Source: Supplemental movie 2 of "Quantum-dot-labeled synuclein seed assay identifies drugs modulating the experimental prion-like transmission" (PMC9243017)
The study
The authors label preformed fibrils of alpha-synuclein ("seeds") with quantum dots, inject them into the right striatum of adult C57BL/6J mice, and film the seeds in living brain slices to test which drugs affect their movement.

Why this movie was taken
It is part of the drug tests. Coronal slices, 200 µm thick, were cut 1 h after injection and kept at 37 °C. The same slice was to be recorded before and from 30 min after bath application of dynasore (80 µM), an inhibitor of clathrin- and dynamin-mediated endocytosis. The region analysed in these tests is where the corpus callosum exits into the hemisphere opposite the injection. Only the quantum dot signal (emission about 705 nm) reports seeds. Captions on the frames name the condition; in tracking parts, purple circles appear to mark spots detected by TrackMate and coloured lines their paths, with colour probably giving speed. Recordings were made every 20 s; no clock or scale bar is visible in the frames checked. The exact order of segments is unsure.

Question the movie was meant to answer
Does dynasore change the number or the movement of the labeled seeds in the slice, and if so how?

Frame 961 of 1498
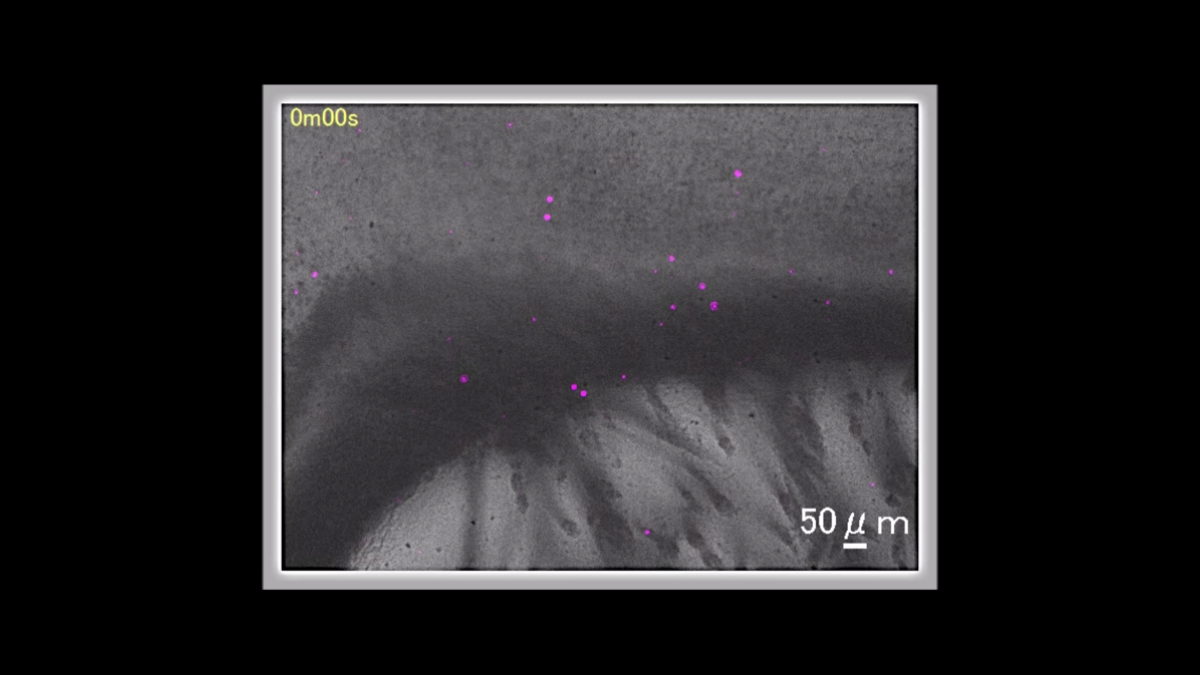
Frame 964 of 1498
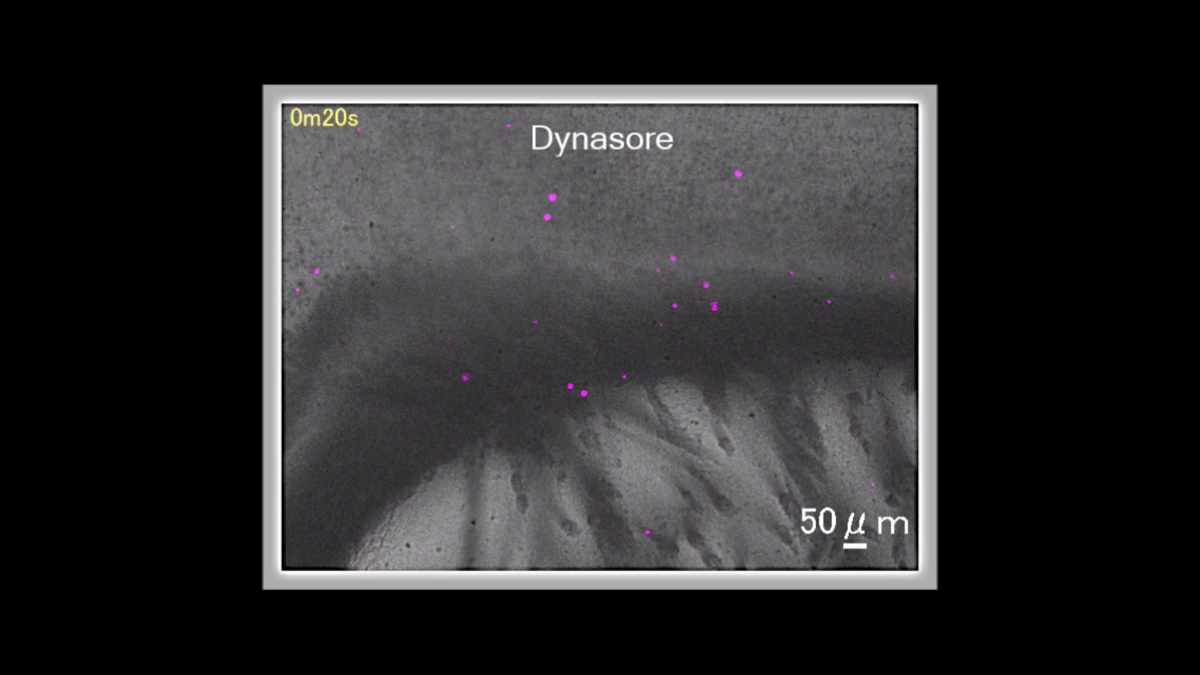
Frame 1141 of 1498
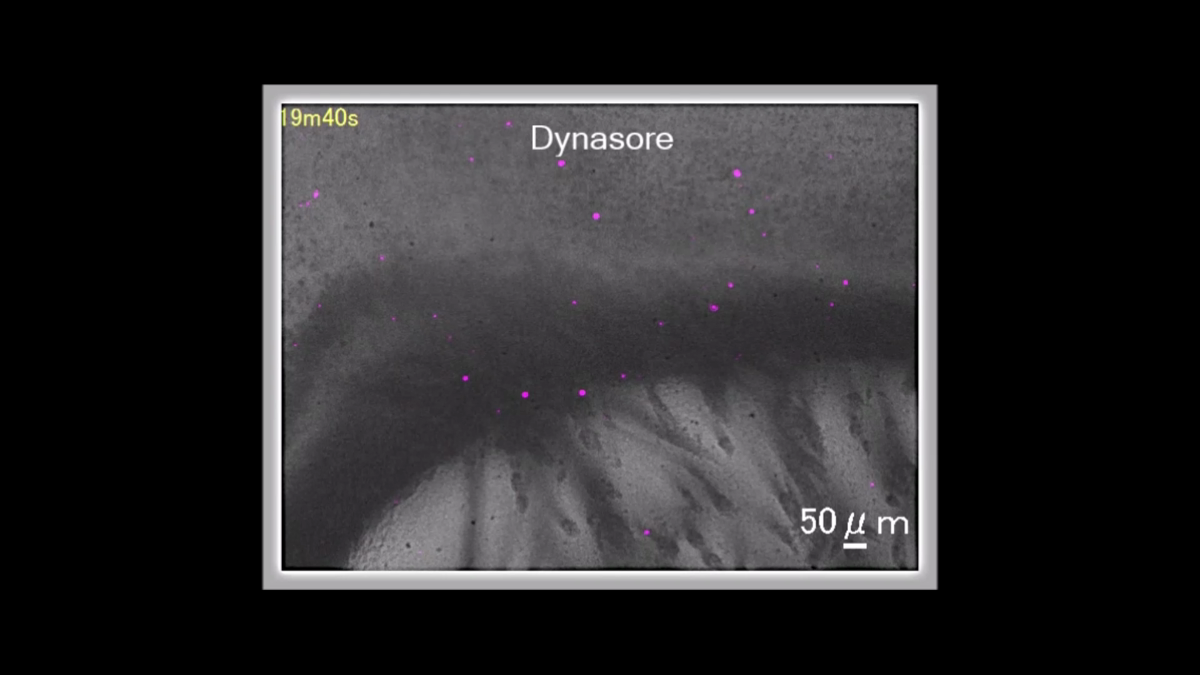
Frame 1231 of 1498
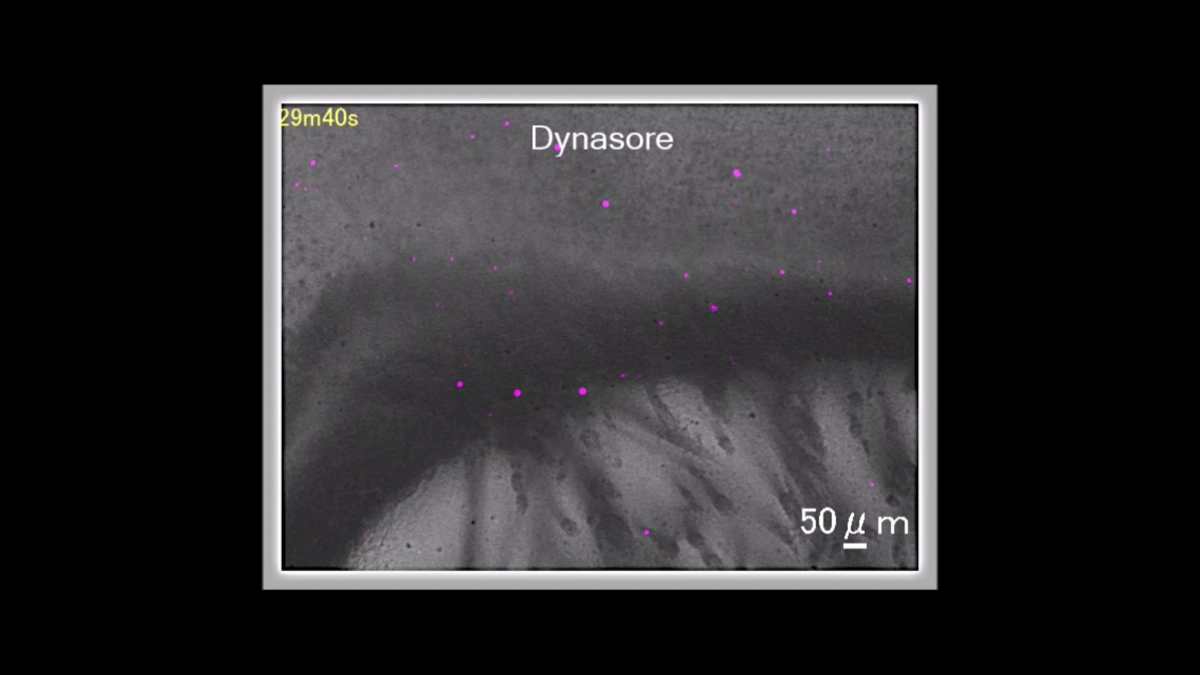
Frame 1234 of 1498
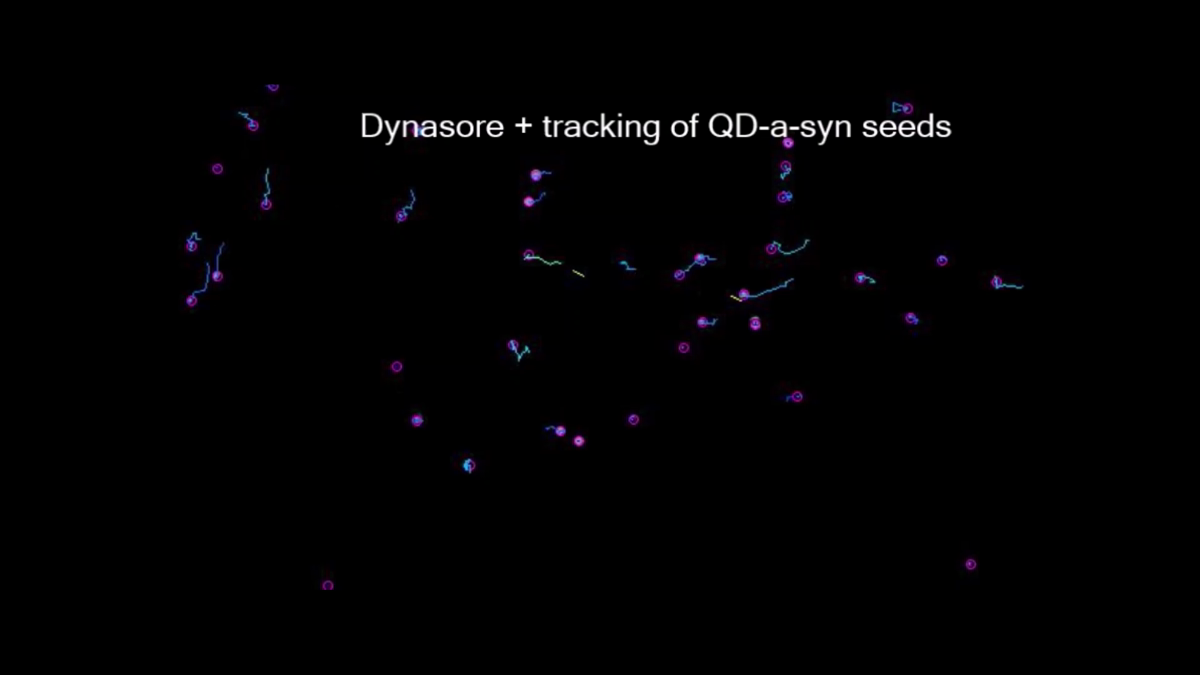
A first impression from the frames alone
An unlabelled dark speck appears to travel the same oblique way as the seeds, beside a fixed speck. Seen in frames: in the close-ups a small dark speck with no quantum dot signal shifts from image to image, away from the midline and toward the pia. It covers very roughly 150 µm in 22 minutes (about 0.1 µm/s by the scale bar). Another dark speck nearby holds its position, so the slice and stage are not drifting. From about 18 minutes a labelled seed climbs from nearly the same starting place in a similar direction, somewhat faster. Inference: if the speck is debris on or above the tissue, it is an accidental passive tracer. Some seed movement would then be fluid flow over or through the slice, which dynasore would not be expected to stop. The earlier notes argued for flow only from the seeds. The speck is small and its identity from image to image is inferred.

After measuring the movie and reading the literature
Unlabelled debris sometimes drifts alongside labelled protein seeds
In 2 of 7 recordings of mouse brain slices, unlabelled dark objects moved in roughly the same direction as nearby glowing protein seeds, and one cell-sized object tumbled along the nerve tract at seed speed before any drug, so some of the seed motion there might be drift in fluid, though that was not tested.

What cannot be tested here comes first: there is no depth, no bead, no fixed slice and no flow measurement in these files. That fluid moves the objects, and that it moves seeds, is inference.

What is seen is solid. Under dynasore one unlabelled dark speck is found in 90 of 90 steps, moving 167 µm in 29 minutes at 0.09 µm/s, while the tissue and most neighbouring specks hold still. It carries no quantum dot signal. It has company: seven moving dark tracks, probably six objects. Their headings resemble those of seeds crossing the same places, with per-track medians of 4 to 41 degrees and 15 of 17 close pairs within 45 degrees. Most of these crossings were not simultaneous. Seeds there go two to five times faster.

The strongest case is one body in movie 4, before drug. About 23 by 11 µm, it rests, travels 227 µm along the callosal border at 0.39 µm/s, turns roughly once on the way, and stops. No axon carries such a body, and the turning looks like passive tumbling. Of five mobile seeds beside it at the same time, four went within 45 degrees of its heading; two matched its speed well, one diverged by 55 degrees, two were much slower, and a sixth seed was still.

The counts limit the claim. Unlabelled movers are clear in 2 of 7 recording parts and weak in one. Four parts show none that convinced me, including the main Pre part where seeds move well, although planted moving specks were recovered 21-24 times out of 24 in every part. A flow that always carries debris is therefore not supported; there may simply be no loose debris there.

The paper's own data favour real transport as well. Colchicine slows seeds and motor inhibitors act by direction; activity drugs change seed number, with velocity mostly little changed; labelled tubulin and microtubules hardly migrate. The specks do not overturn this.

Best reading: local, probably intermittent fluid movement carried loose debris in two slices, and may have carried some seeds. Crawling cells remain possible for the dynasore specks, and debris and seeds could share the tract's direction for separate reasons.

Figures 1-5, S5 and S12, the Methods and the supplement legends do not mention moving debris; bright field served only for focus. The nearest other paper opened, PMC4793083, notes unbound quantum dots diffusing outside cells in slices. New here is the directed motion of unlabelled bodies beside the seeds.

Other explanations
1. Motile cells crawling (microglia, leukocytes), unrelated to seeds: about 20% overall. For: main speck 5.6 µm/min, ~11 µm, stop-and-go, slower than seeds. Against: the movie 4 body at ~23 µm/min turns end over end on a straight path. Not excluded for the dynasore specks.
2. Separate processes sharing tract geometry (seeds in axons, debris outside): about 15%. For: speeds differ under dynasore; no movers in 4 of 7 parts. Against: objects share outward sense as well as axis. One field gives limited evidence. This rival allows debris flow without any seed being carried.
3. Stage or tissue drift: excluded (at most 0.65 px; neighbours fixed).
4. Out-of-focus or dim seeds: about 3%. No magenta above surround; label below display threshold cannot be excluded.
5. Compression or linking artefact: excluded for the main speck (90/90 steps) and the movie 4 body (seen frame by frame). Possible for the weakest dark tracks.

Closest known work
PMC9243017 (source, opened): same movies; seeds move along the callosum, attributed to endocytosis and axonal transport; unlabelled movers not reported.
PMC4793083 (nearest other paper, opened, keyword passages): single quantum dots in acute rat brain slices; unbound dots diffuse rapidly outside cells and cannot be washed away. Same: a fraction of label may move outside cells. Differs: no directed motion, no unlabelled debris. What is left as new: unlabelled, even cell-sized, objects moving with seed-like headings, in 2 of 7 recording parts.
PMC5578736, PMC8815211 (search hits, not opened): diffusion versus convection of solutes in brain. PMC3192704 (not opened): pump-driven convection of particles in grey and white matter.
Six searches gave no report of this; drift of loose debris in wet preparations is ordinary in itself.

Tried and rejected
Stage drift. A mis-linked single speck (90/90 steps). Dark movers in main Pre (short links in texture, none convincing; 24 of 24 planted specks recovered, a check, so the gap counts against a constant flow carrying debris). Same planted test elsewhere: main dynasore 21/24, movie 3 Pre 24/24, movie 3 drug 24/24, movie 4 Pre 23/24, movie 4 drug 24/24, movie 1 21/24; planted specks had 40% contrast and steady speed, so fainter or stop-start ones could be missed. Strict filter left 4 real candidates in main Pre, 11 in dynasore, 3 in movie 3 Pre. Dotted lines in movie 3 Pre: unexplained, not used. Movie 3 sharpness boxes overlapped captions: not used. The first body track in a check jumped to a fixed neighbour at about step 20; redone in a check, where steps 20 and 28 are poorly fitted. Checks failed; a check ended after three parts and was completed in a check.

